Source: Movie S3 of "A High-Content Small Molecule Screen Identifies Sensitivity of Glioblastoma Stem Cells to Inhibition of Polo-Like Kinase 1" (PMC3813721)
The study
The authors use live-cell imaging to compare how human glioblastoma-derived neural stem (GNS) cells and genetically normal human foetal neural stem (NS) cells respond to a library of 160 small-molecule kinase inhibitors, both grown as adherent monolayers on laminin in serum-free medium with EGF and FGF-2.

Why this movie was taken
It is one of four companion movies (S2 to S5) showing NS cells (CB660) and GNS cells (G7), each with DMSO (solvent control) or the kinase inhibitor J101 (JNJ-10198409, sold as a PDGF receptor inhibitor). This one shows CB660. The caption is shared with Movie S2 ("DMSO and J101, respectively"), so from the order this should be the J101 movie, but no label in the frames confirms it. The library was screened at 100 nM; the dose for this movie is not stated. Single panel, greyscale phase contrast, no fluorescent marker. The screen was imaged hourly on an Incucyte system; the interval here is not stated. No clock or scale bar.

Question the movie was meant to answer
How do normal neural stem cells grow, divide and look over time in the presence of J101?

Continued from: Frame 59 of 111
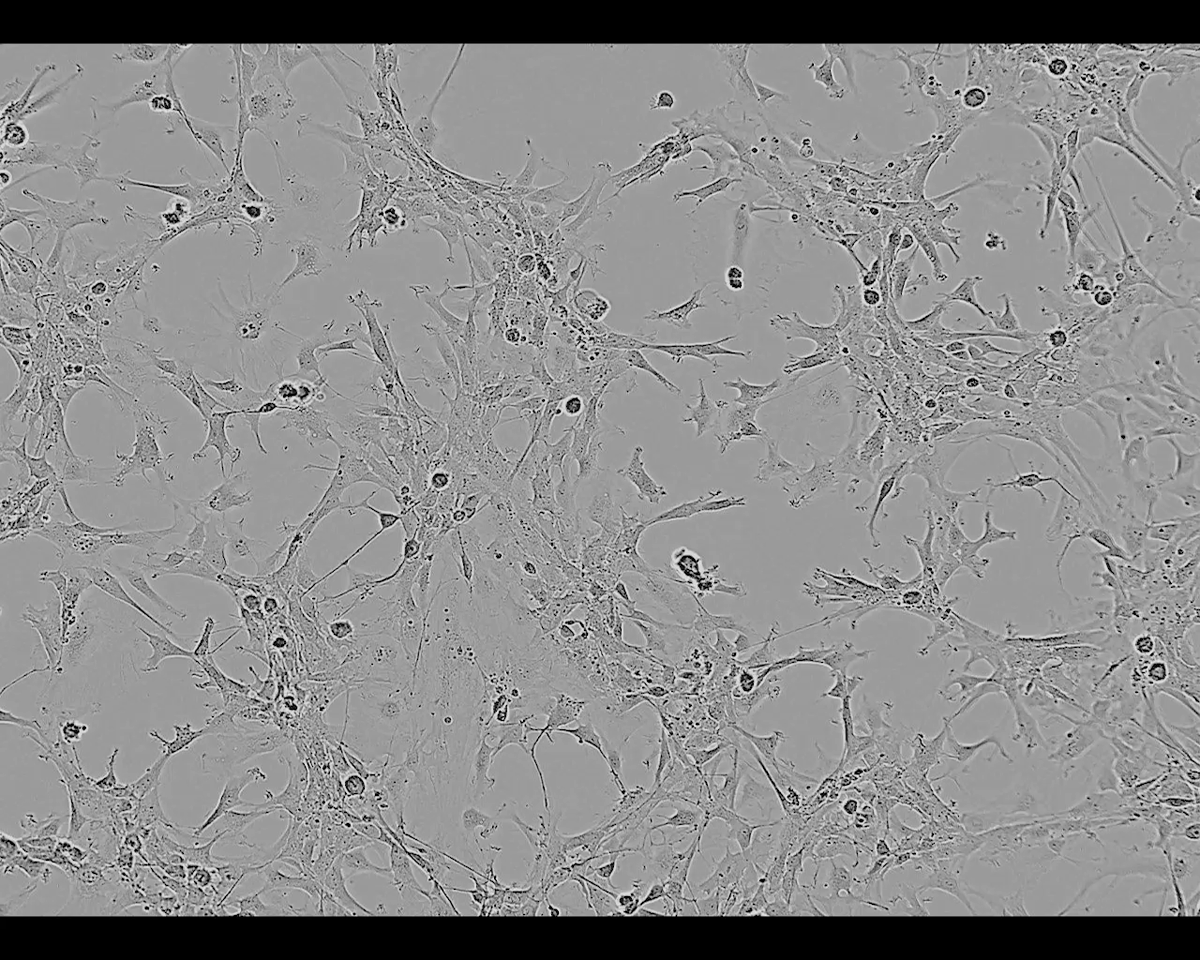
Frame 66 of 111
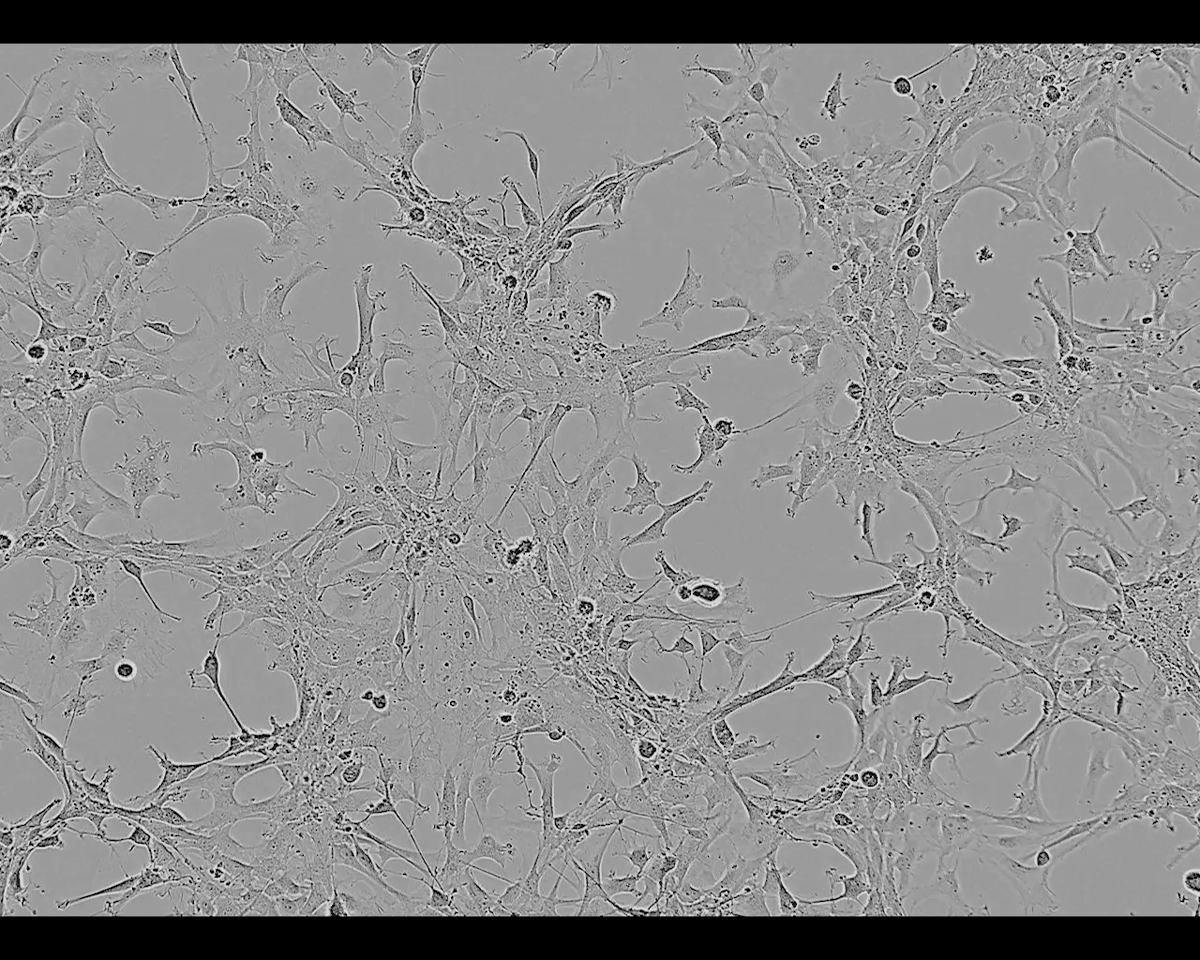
The NS cells now enter and leave the rounded state at about equal rates, with roughly 20 to 27 round from frame 59 to 66, about half the number present near 46. In the lower-left cord, three small rounded cells present at 59 have merged back into the spread layer by 61, and the tight pair in the upper clearing loosens and spreads over the same span. Both fit daughters rebuilding laminin adhesions after division, which further weakens the idea of a sustained mitotic block.

Other exits are less clear. A large sphere at the lower left turns into a lumpy cluster by 61 that cannot be followed, and a central cell becomes dark and multi-lobed by 66, either blebbing or dying. The granular, spiky cell stays contracted and now has two unequal bodies, perhaps abnormal cleavage or a large bleb.

Spread cells bridge the central clearing and converge into a V-shaped junction above it, probably through migration and actomyosin tension, while wide gaps persist.

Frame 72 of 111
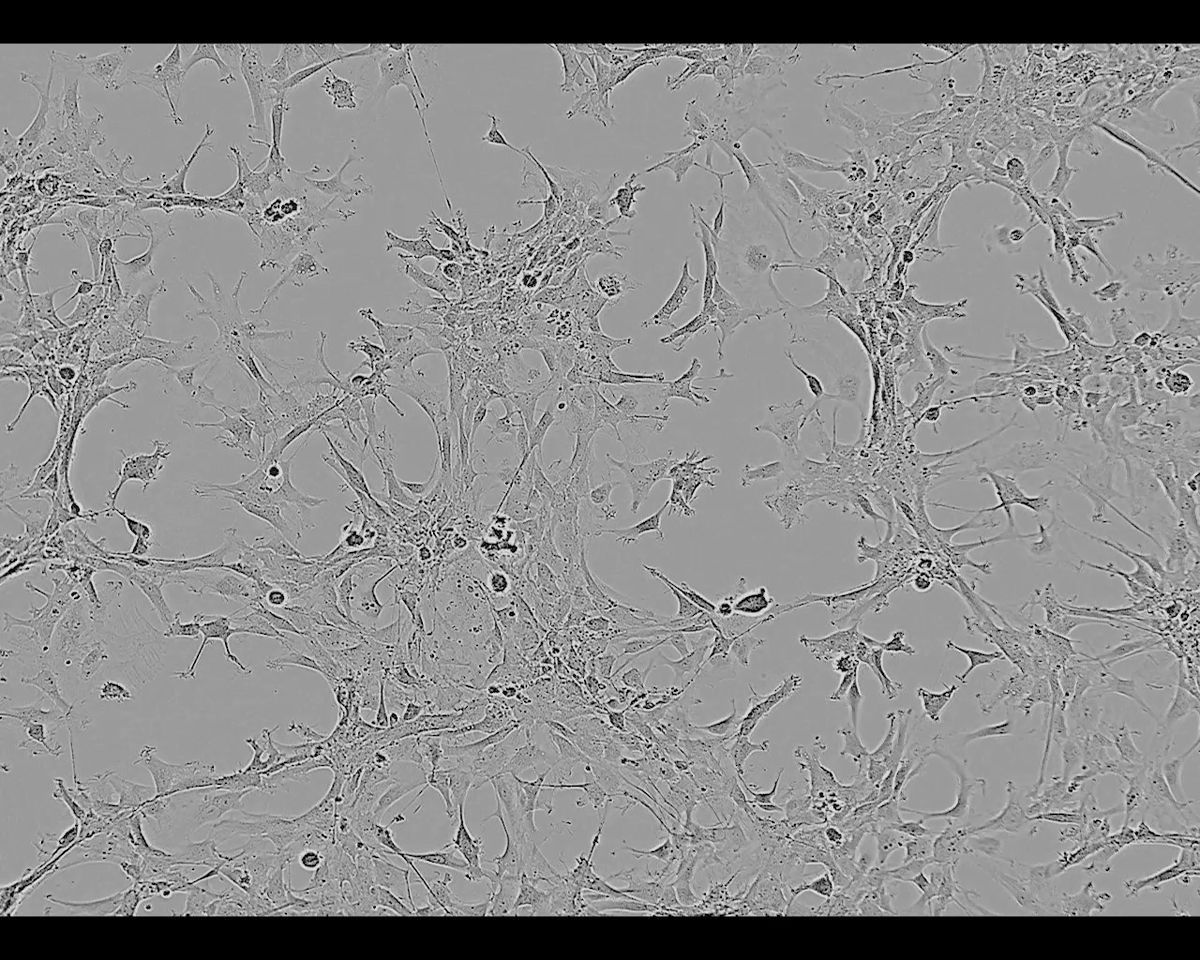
The NS cells keep dividing briskly while their network loses some bridges. In the lower-left cord a cell not round at frame 66 is a sphere by 68, two-lobed by 70 and merged into the spread layer by 72, so rounding, cleavage and re-adhesion fit within three imaging intervals. The sphere below the central stream becomes a close pair by 68. New spheres elsewhere show continued mitotic entry, but exits outpace it, because the number of round cells falls from about 27 at 66 to about 15 at 72.

Death may run alongside. The dark, lobed central cell smooths out at 68, then breaks into scattered bodies by 72, making apoptosis more likely than harmless blebbing. A large cell rounding in the upper left ends as a lobed cluster, either blebbing daughters or another death.

The V-shaped junction contracts into a clump, and bridges on both sides of the central clearing part, probably because actomyosin tension outpulls adhesions. In the lower-left gap, a bipolar cell draws back its long process from the cord below, ordinary migratory retraction.

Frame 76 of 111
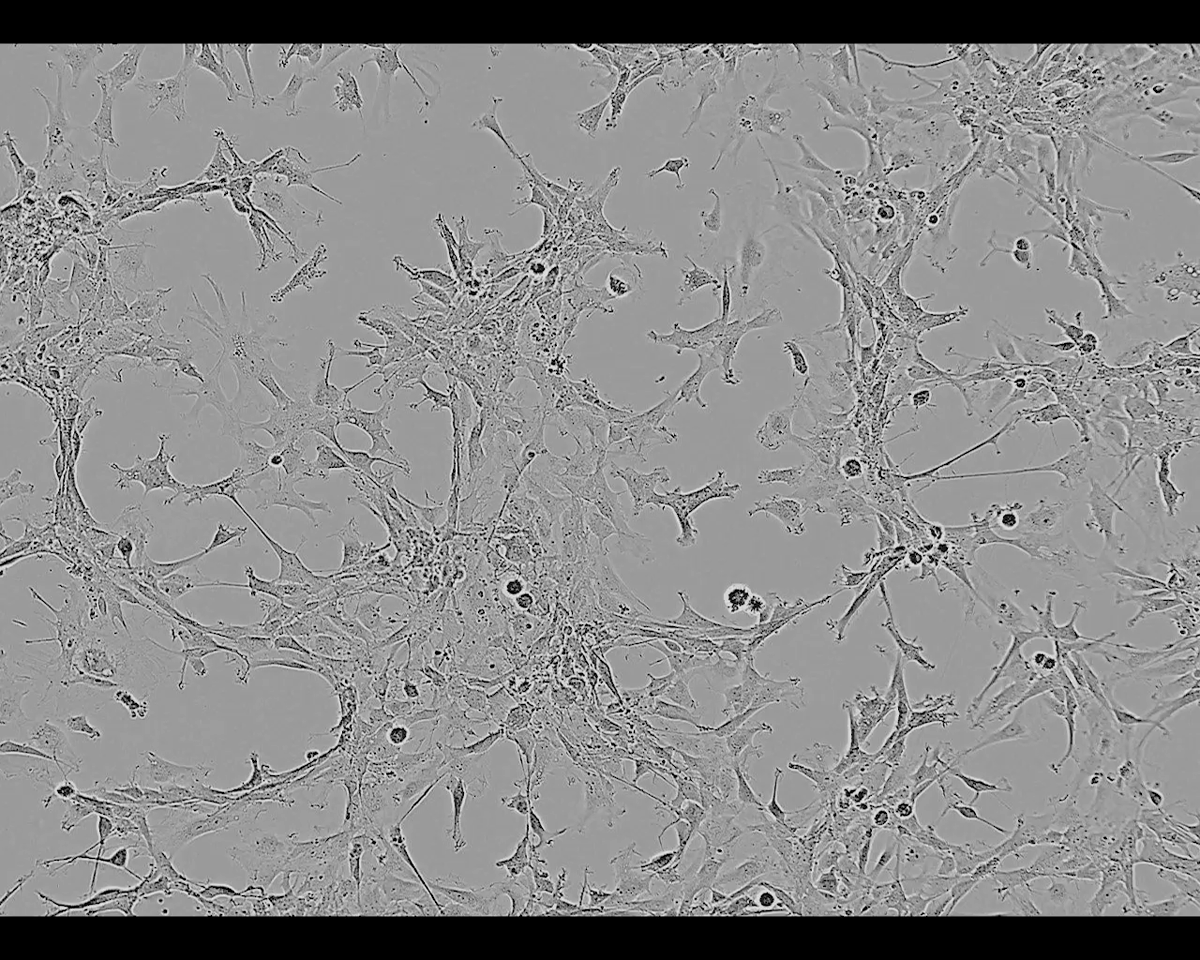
The NS cells keep dividing while dying and contracting cells behave in more than one way. In the right-hand clearing, a cell not round at frame 72 is a sphere with a dark central bar at 74, probably a metaphase plate, and a tight two-lobed pair by 76. A close pair also stands by 76 near where the sphere below the central stream was at 72, but only a small lobed cluster is there at 74, so its parentage is uncertain. New spheres elsewhere show that mitotic entry continues.

The lobed upper-left cluster merges into spread, branching cells by 76, which favours blebbing daughters over death. I was also too confident about apoptosis in the central stream: the scattered bodies there are replaced by one knobbly sphere at 74, so violent blebbing is possible, although its later fate is lost in the crowd. A stronger death candidate lies beside the central clearing, where the granular, spiky cell, contracted since about frame 55, blebs at 74 and becomes two knobbly, refractile bodies by 76.

Beneath it, spread cells thicken the bridge, while the lower-left cord parts near its outer end, probably under contractile tension.

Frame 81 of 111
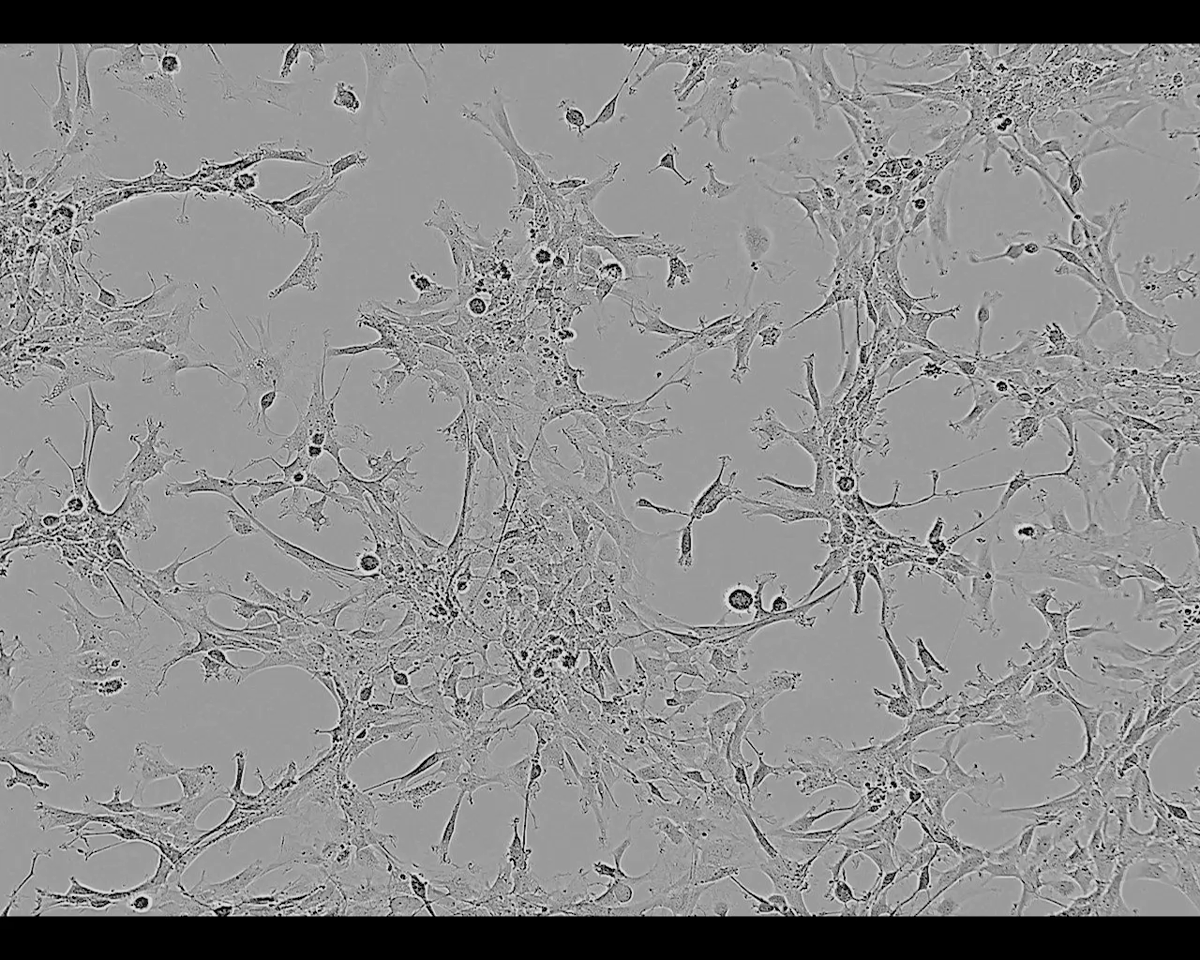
The NS cells complete more ordinary divisions, while a cell I thought was dying shows signs of recovery. To the right of the lower-left clearing, the sphere at frame 76 is replaced by 79 by two small dark bodies linked by a thin strand, and by 81 elongated cells lie there, as daughters do when they rebuild adhesions. Close by, a touching pair that was not round at 76 stands at 79 and has blended into spread cells by 81, so it passed through quickly. In the upper part of the right-hand clearing, a cell that is a sphere at 76 and 79 is dark and two-lobed by 81, probably cleaving. The lower pair in that clearing has respread into the neighbouring cells.

Delay still affects a subset: a sphere in the right-hand cord stays round throughout.

Beside the central clearing, my death candidate now looks doubtful, because the larger knobbly body smooths into a sphere and the smaller sits against the bridge. Unequal cleavage with violent, reversible blebbing is possible, though swelling of a dying cell could look similar.

The vertical cord at the left holds at 79, then parts by 81 and draws into a clump below, probably because tension exceeded adhesion.

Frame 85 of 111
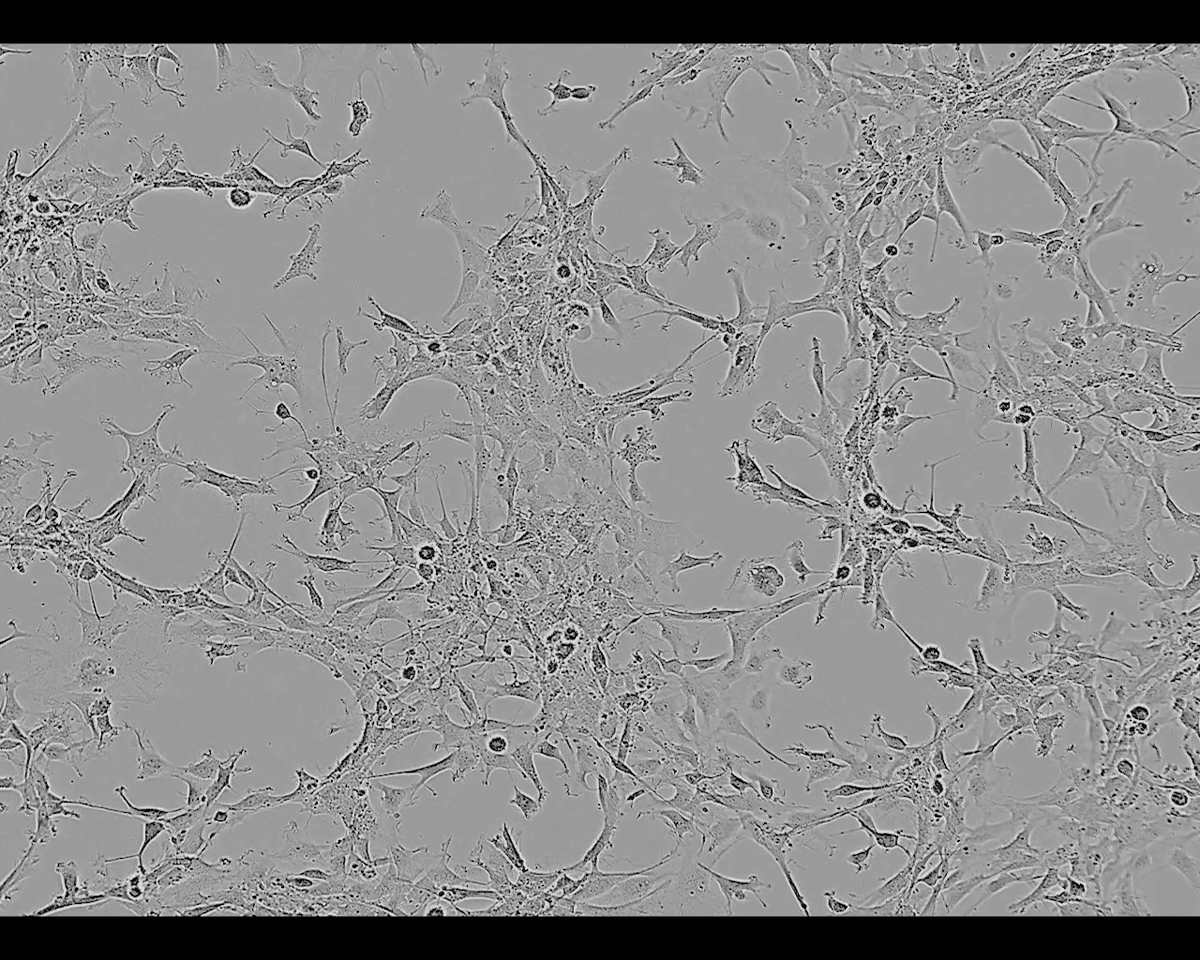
The NS cells show that prolonged rounding can end in re-adhesion without a clean division. Beside the central clearing, the large cell that was spherical at frame 81 has flattened by 83 into a body crowded with bubble-like lobes, and it gains a thin spread margin by 85. This could be mitotic slippage or failed cytokinesis leaving a multilobed or micronucleated cell. Vacuoles or early death would look similar, as nuclei are not labelled. The outcome favours survival so far, though its smaller partner can no longer be told from nearby cells.

The sphere in the right-hand cord stays round throughout, so delay persists in a subset. New spheres below the central stream, beside the right-hand clearing and at the lower right show continuing mitotic entry.

Migration keeps remodelling contacts: a branched group in the clearing separates by 83, and one contracted member appears to have joined the right-hand cord by 85. Above it, cells meet across the gap and form a bridge, countering the earlier losses.

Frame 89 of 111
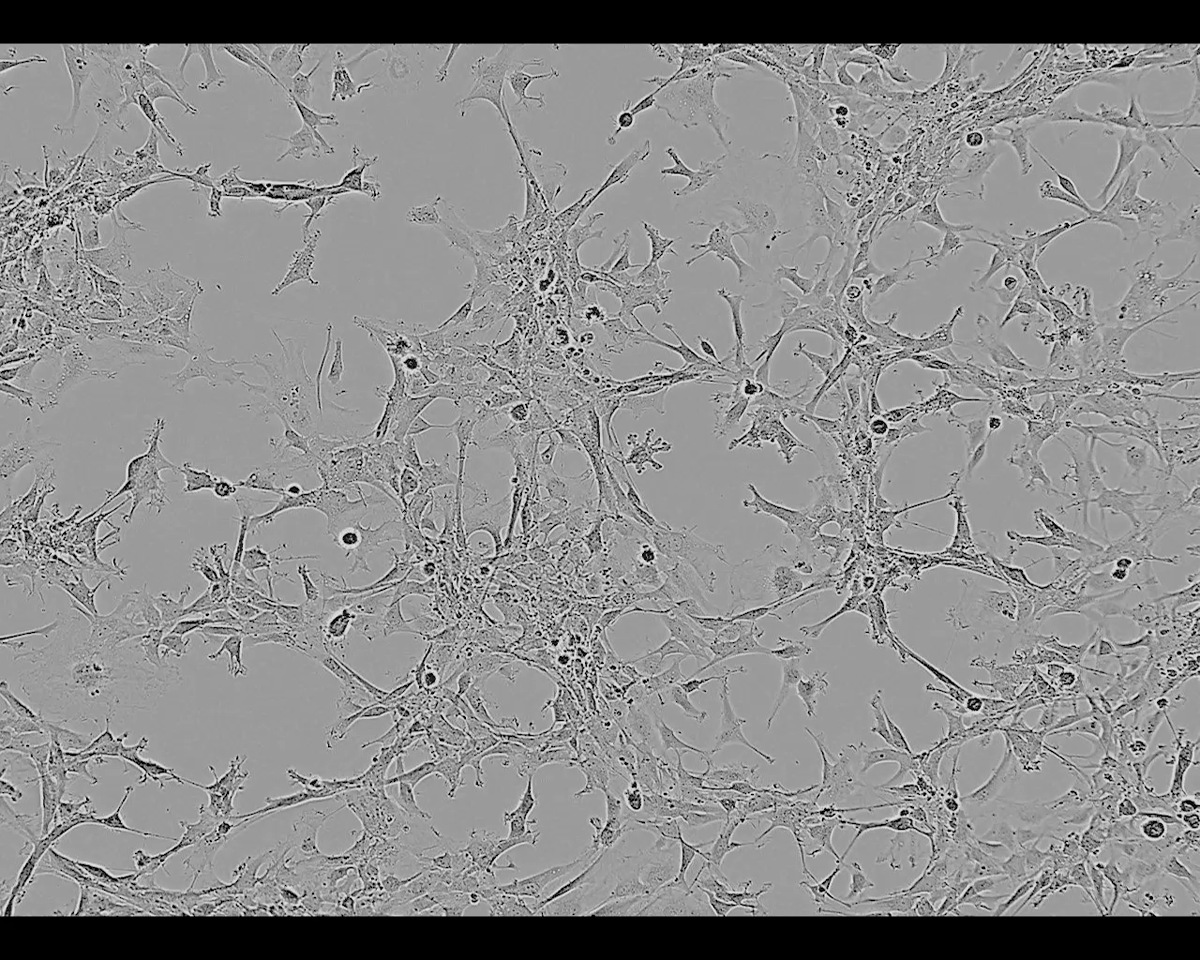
The NS cells show that long-rounded cells can re-enter the layer. The right-hand cord's persistent sphere is gone by frame 87, with flattened cells nearby, although I cannot tell division from slippage. The multilobed cell beside the central clearing flattens into a broad, granular body, which supports survival over early death; its nuclear state remains unknown.

Ordinary cycling continues. The sphere on the upper-left cord holds through 87, then is replaced by elongated cells lying end to end at 89, probably daughters re-adhering along the cord. Above the lower-left clearing, a cell not round at 85 is a large sphere at 87 and an elongated, knobbly body at 89, fitting cleavage, though blebbing could look similar. In the central clearing, a spread cell contracts at 87 and is a sphere against the stream by 89, so entry into rounding persists.

The cord above the lower-left clearing parts, its ends drawing back, probably under tension, while the strand across the right-hand clearing thickens as cells elongate along it.

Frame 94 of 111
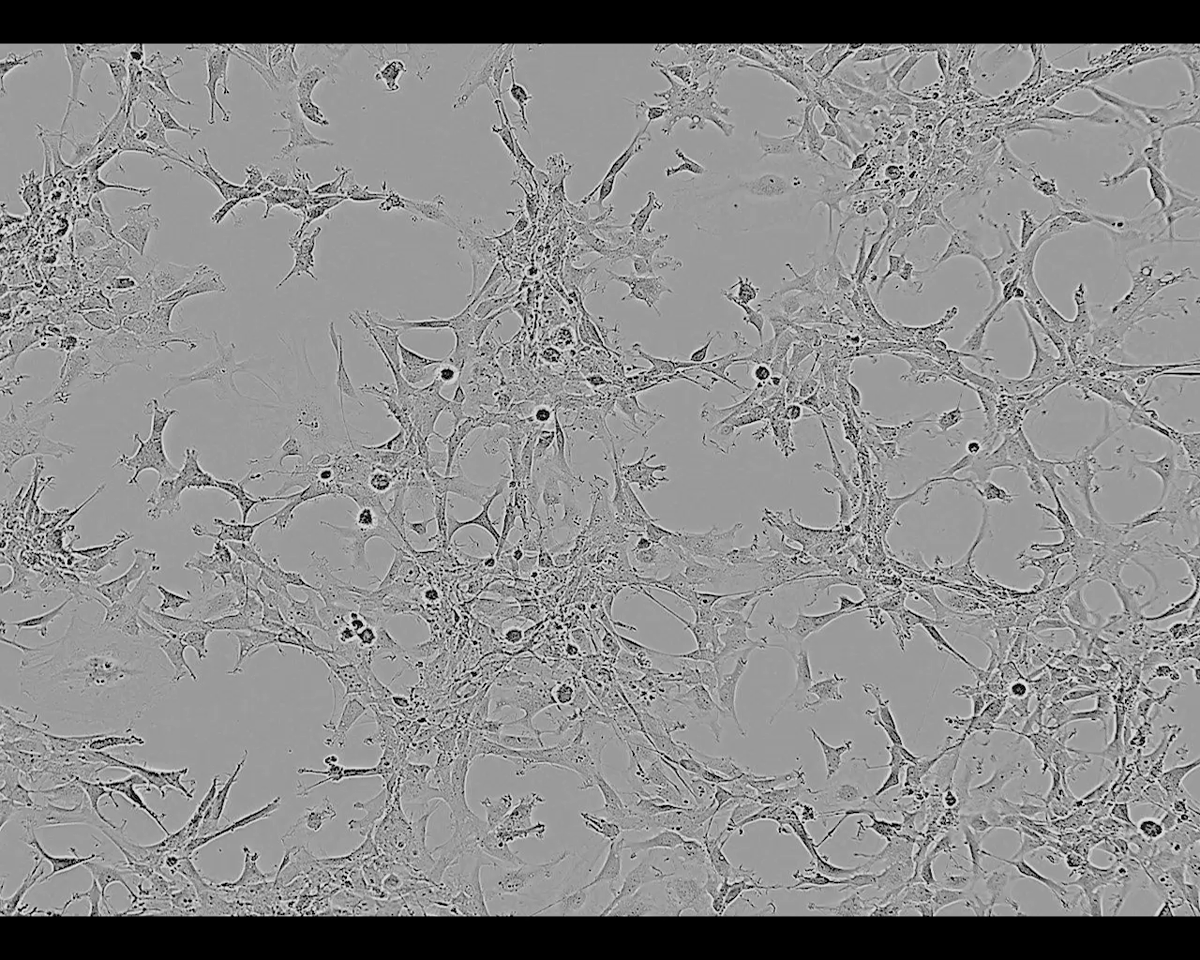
The NS cells again divide at ordinary speed beside others that stay round or round abnormally. Right of the central stream, a cell round at frame 89 is two small bodies at 91 and has blended into spread cells by 94. A pair in the right-hand network flattens into the layer by 91, so daughters still re-adhere quickly.

The cell above the lower-left clearing corrects my last note: its knobbly form at 89 was not completed cleavage, because it is a large sphere again at 91 and a cluster of several rounded bodies by 94. Multipolar division after a delay or apoptotic fragmentation could produce this; whether the bodies respread would help separate them. The nearby cell in the left-central clearing, a smooth sphere at 89 and 91, is knobbly by 94, as its cortex blebs late in mitosis or in death, while a larger cell on the cord above it has rounded by 91 and is still round at 94. The large sphere at the lower right also stays round throughout.

In the right-hand network, a multicellular cord thins to a fine process by 91 and largely parts by 94, probably under contractile tension and migration.

